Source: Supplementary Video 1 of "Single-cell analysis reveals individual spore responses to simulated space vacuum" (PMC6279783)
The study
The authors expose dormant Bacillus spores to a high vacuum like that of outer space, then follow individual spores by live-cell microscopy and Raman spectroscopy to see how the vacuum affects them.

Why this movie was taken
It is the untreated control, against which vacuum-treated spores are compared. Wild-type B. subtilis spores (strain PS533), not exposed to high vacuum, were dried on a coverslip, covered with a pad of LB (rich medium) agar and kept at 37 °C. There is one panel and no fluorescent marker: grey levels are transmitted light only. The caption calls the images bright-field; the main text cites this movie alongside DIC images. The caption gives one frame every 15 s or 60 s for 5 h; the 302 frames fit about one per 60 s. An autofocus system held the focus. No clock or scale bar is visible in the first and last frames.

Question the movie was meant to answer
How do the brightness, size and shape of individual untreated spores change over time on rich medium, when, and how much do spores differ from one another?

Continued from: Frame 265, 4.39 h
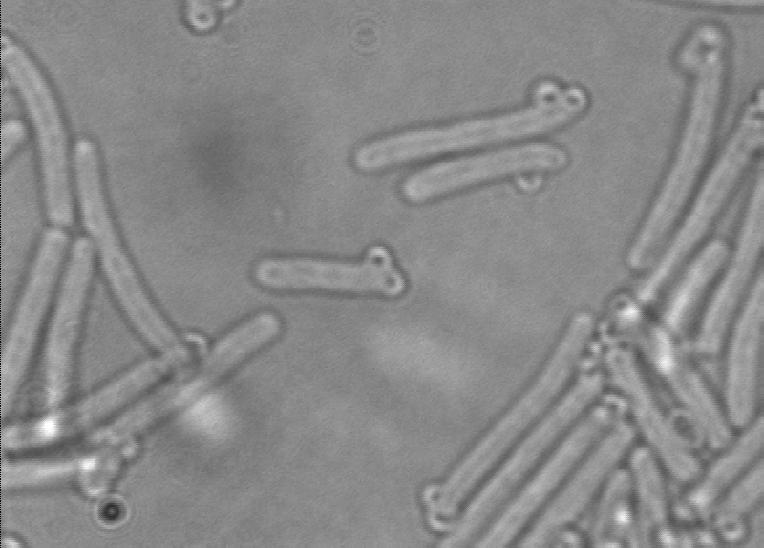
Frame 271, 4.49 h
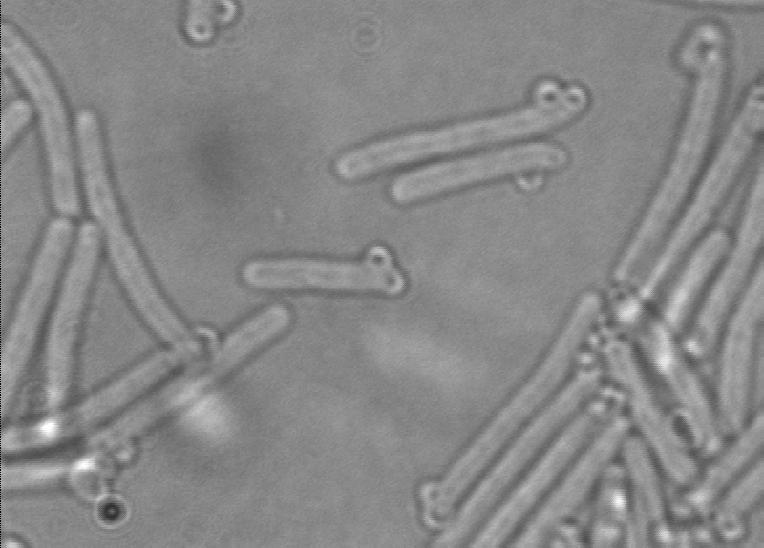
The cells are still elongating, and in the crowded cluster that growth is now deforming and rearranging the spent coats. An empty-looking coat ring between two short lower-right rods is gradually squeezed from a rounded outline into a narrow, darker oval, as expected of a flexible shell pressed by its neighbours. Nearby, a flat, pale flap at one rod's inner end becomes a compact bright spot between 4.42 and 4.44 h and stays that way. That step is too quick for growth, so it is probably a strained coat fragment curling or turning, like the earlier recoil.

The upper-right cell's free end and the outermost fan rod's inner end advance toward each other, roughly halving their gap beside the coat debris. On the left, the upright rods keep driving the upper-left cell outward while the curved rod slides past.

The stacked and central cells lengthen by about 7–8% in six minutes, so crowding aside, growth shows no clear slowing. No convincing septum is visible.

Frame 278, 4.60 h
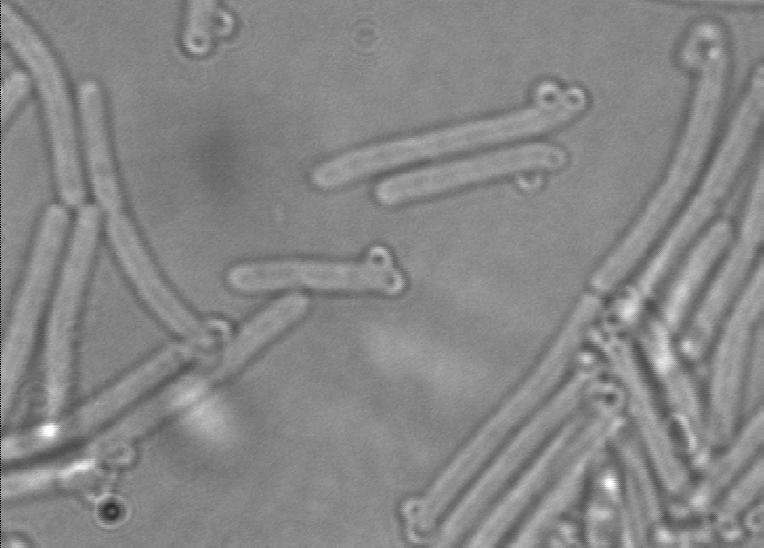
Elongation has brought more separately germinated cells into collision, and the contacts now decide which cell ends can move. In the lower-right cluster, the upper-right cell's free end and the outermost fan rod's inner end close their last gap. From about 4.57 h the fan rod, which is the former isolated bottom cell, is driven back, carrying its coat-bearing outer end outward after an hour of near-standstill. Its pace is mostly about what the combined elongation of the two butted rods would supply, with one larger step by 4.60 h, so growth that had been filling the gap is probably being redirected, perhaps with a small release of adhesion or friction. This again shows the coat to be a weak anchor. The end-to-end pair is not the product of division.

The free rod from the left cluster reaches the central cell's flank, and the central cell looks slightly bowed there. The curved rod bends more sharply beside the upright rods; this is probably side pressure, though a hidden septum acting as a hinge is possible.

The stacked and central cells still lengthen by about 8–9% in seven minutes, with no clear slowing. No convincing septum is visible.

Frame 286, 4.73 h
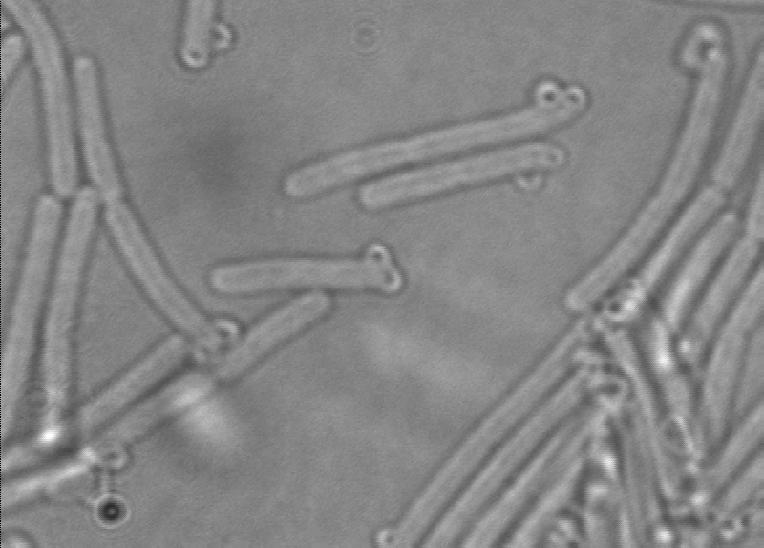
The first convincing cell divisions are now appearing, so growth is beginning to increase cell number as well as length. In the curved rod on the left, the bend resolves by 4.73 h into a notch between two blunt, angled ends, roughly midway along. The rod beside the upper-right cell develops a similar break with slightly offset ends. Both probably reflect septa, built in other work by FtsZ-directed wall synthesis, now being split by wall hydrolases. This favours the hidden-septum hinge over side pressure alone as the cause of the curved rod's earlier bend, though crowding probably opened the angle.

In the lower-right cluster, the butted ends lose alignment: the upper-right cell's free end slips past while the outermost fan rod is driven outward, coat still attached. The left-cluster rod likewise slides along the central cell's flank.

The stacked and central cells lengthen by about 9% in eight minutes, perhaps slightly slower than before, without visible division; internal septa remain possible.

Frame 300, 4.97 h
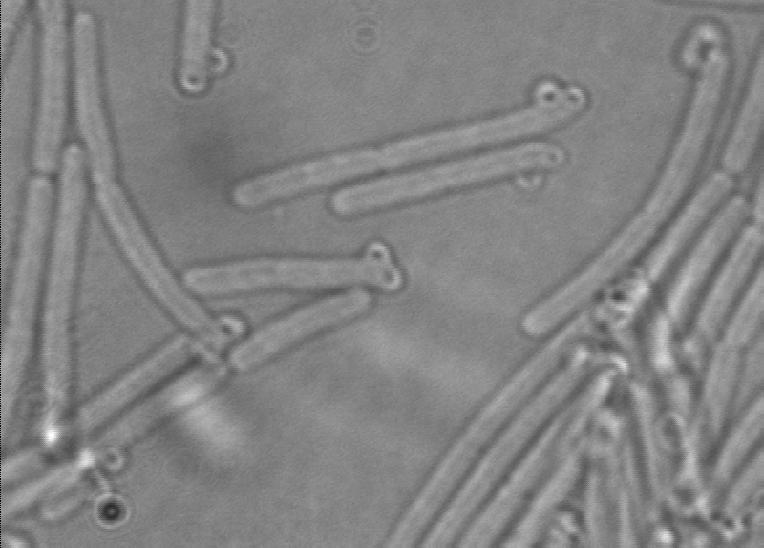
The microcolony now combines elongation with cell separation. The break in the rod beside the upper-right cell opens into a gap between blunt, offset ends by 4.97 h, and another lower-right rod shows a similar step. The curved rod's two halves stay distinct and angled, supporting the earlier reading of division. The upper-right cell stays bent near its midpoint without narrowing, so pressure from the rods alongside explains the bend as well as a hidden septum would. The upper stacked cell has only a faint notch, somewhat past halfway from its coat, that moves with the growing wall; it may mark a septum, but division remains uncertain.

In the fan, one rod's inner end advances into an empty coat ring, flattening it into a bright arc by 4.93 h, as expected of a flexible shell. On the left, one upright rod slides alongside the upper-left cell, and the late central cell's free end meets the curved rod.

The stacked and central cells lengthen by only about 14–18% in 14 minutes, implying a doubling nearer 60–75 minutes. Growth is probably slowing modestly, though the cause is not visible.

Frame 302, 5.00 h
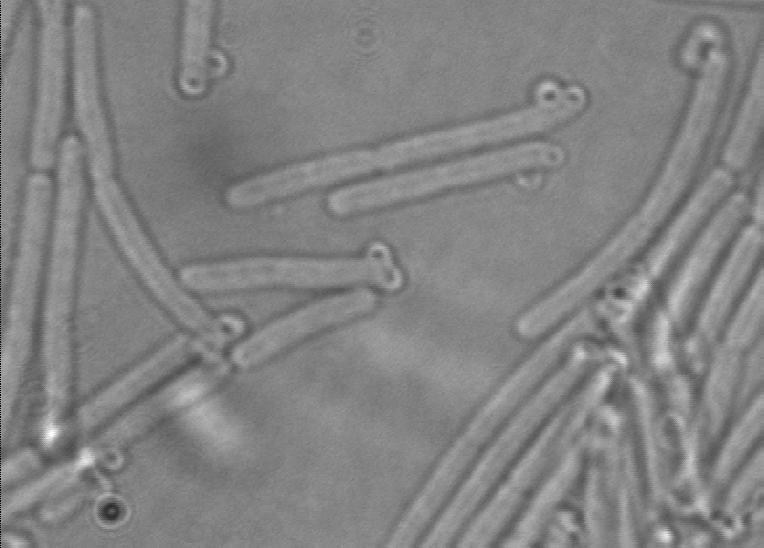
The cells are still elongating, with no new separation in these last two minutes. The free ends of the upper stacked, upper-right and late central cells advance slightly; the stacked and central cells gain about 2%, compatible with the slower recent growth, though too little to time reliably. On the left, the upright rod slides further along the upper-left cell while the neighbouring end-to-end pair shifts outward, so crowded growth still drives rearrangement. The rod against the central cell's flank arches slightly more, probably from that contact. The upper stacked cell's faint notch persists without a gap, and the upper-right cell stays bent, so whether either holds a septum is still open.

Every in-focus spore that could be followed has left dormancy, so this control shows that untreated spores of one genotype differ mainly in when they germinate. Early differences in waiting persist as differences in rod length, though reduced: dimming spread over about 1.3 h, whereas the scorable coats opened within about 0.8 h of one another.

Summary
A dormant *B. subtilis* spore is a dry core held by CaDPA, cortex and coat. In other work, nutrients binding germinant receptors trigger CaDPA release, cortex hydrolysis and core hydration, then metabolism restarts. Here, every spore stayed refractile through 0.23 h. The first lost refractility at 0.27 h, just over half had by 0.66 h, all but about four of those lying flat by 1.30 h, and the last of these by 1.61 h; one apparently end-on spore could not be timed. Dimmed spores became ovals about half as wide again, consistent with hydration and swelling, then swelled only slowly while probably ripening.

From about 2 h they enlarged faster: isolated cells gained roughly 50–85% in outline area between about 1.6 h and coat opening. Coats opened abruptly from about 2.4 h, the late central cell's only at 3.12–3.19 h. Freed rods grew at nearly constant width, doubling in about 50 minutes, slowing to about 60–80 minutes near the end. From about 4 h, growing cells collided and pushed one another. The first convincing separations appeared by 4.73 h, though many rods remained undivided in outline at 5.00 h.

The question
The movie answers this partly: clearly for timing, less well for amounts. Brightness stays high, then in most spores falls within minutes; the spore widens as it dims, and roughly 1.5–2.1 h then pass before its coat opens. The wait before dimming varied about sixfold, from 0.27 to 1.61 h, even between touching spores. In other work, heat-activated spores on a minimal medium also waited variably (63 ± 56 minutes) but dimmed quickly (3.5 ± 0.9 minutes; PMC3607599). The 0.00 and 1.30 h frames show this contrast; 3.62 and 5.00 h show its consequence in rod length.

Saturated signal hides initial brightness differences and slow CaDPA leakage. Glare, tilt and a focus step near 1.6 h blur size measurements, and no scale bar is visible. In the companion movie most treated spores also dim but few become rods; those spores were heated as well, so the pair does not isolate the vacuum's effect.

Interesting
Late germinators partly caught up. In twelve cells whose coat opening could be timed by eye, the eight that dimmed by 0.8 h took about 1.9–2.1 h to open, and the four that dimmed later only about 1.5–1.7 h. Medium conditioned by neighbours or earlier metabolic activation could explain this. Confidence is moderate, from one field; measure many spores, with and without medium flow.

The coat seems to be an elastic shell. The lower stacked cell snapped straight within a minute near 3.08 h, and fragments curled or flattened while rods grew steadily. Coat restraint could shape emergence. I am fairly confident of the mechanics, less of the identity; label coat proteins and compare coat mutants.

Separation lags behind growth. The upper stacked rod is roughly a dozen widths long at 5.00 h with only a faint notch. Either septation is delayed or hidden septa leave cells chained; long undivided cells are common on rich solid medium (PMC3607599). The length is certain, the cause is not; membrane dye, DNA stain and FtsZ-GFP would distinguish them.

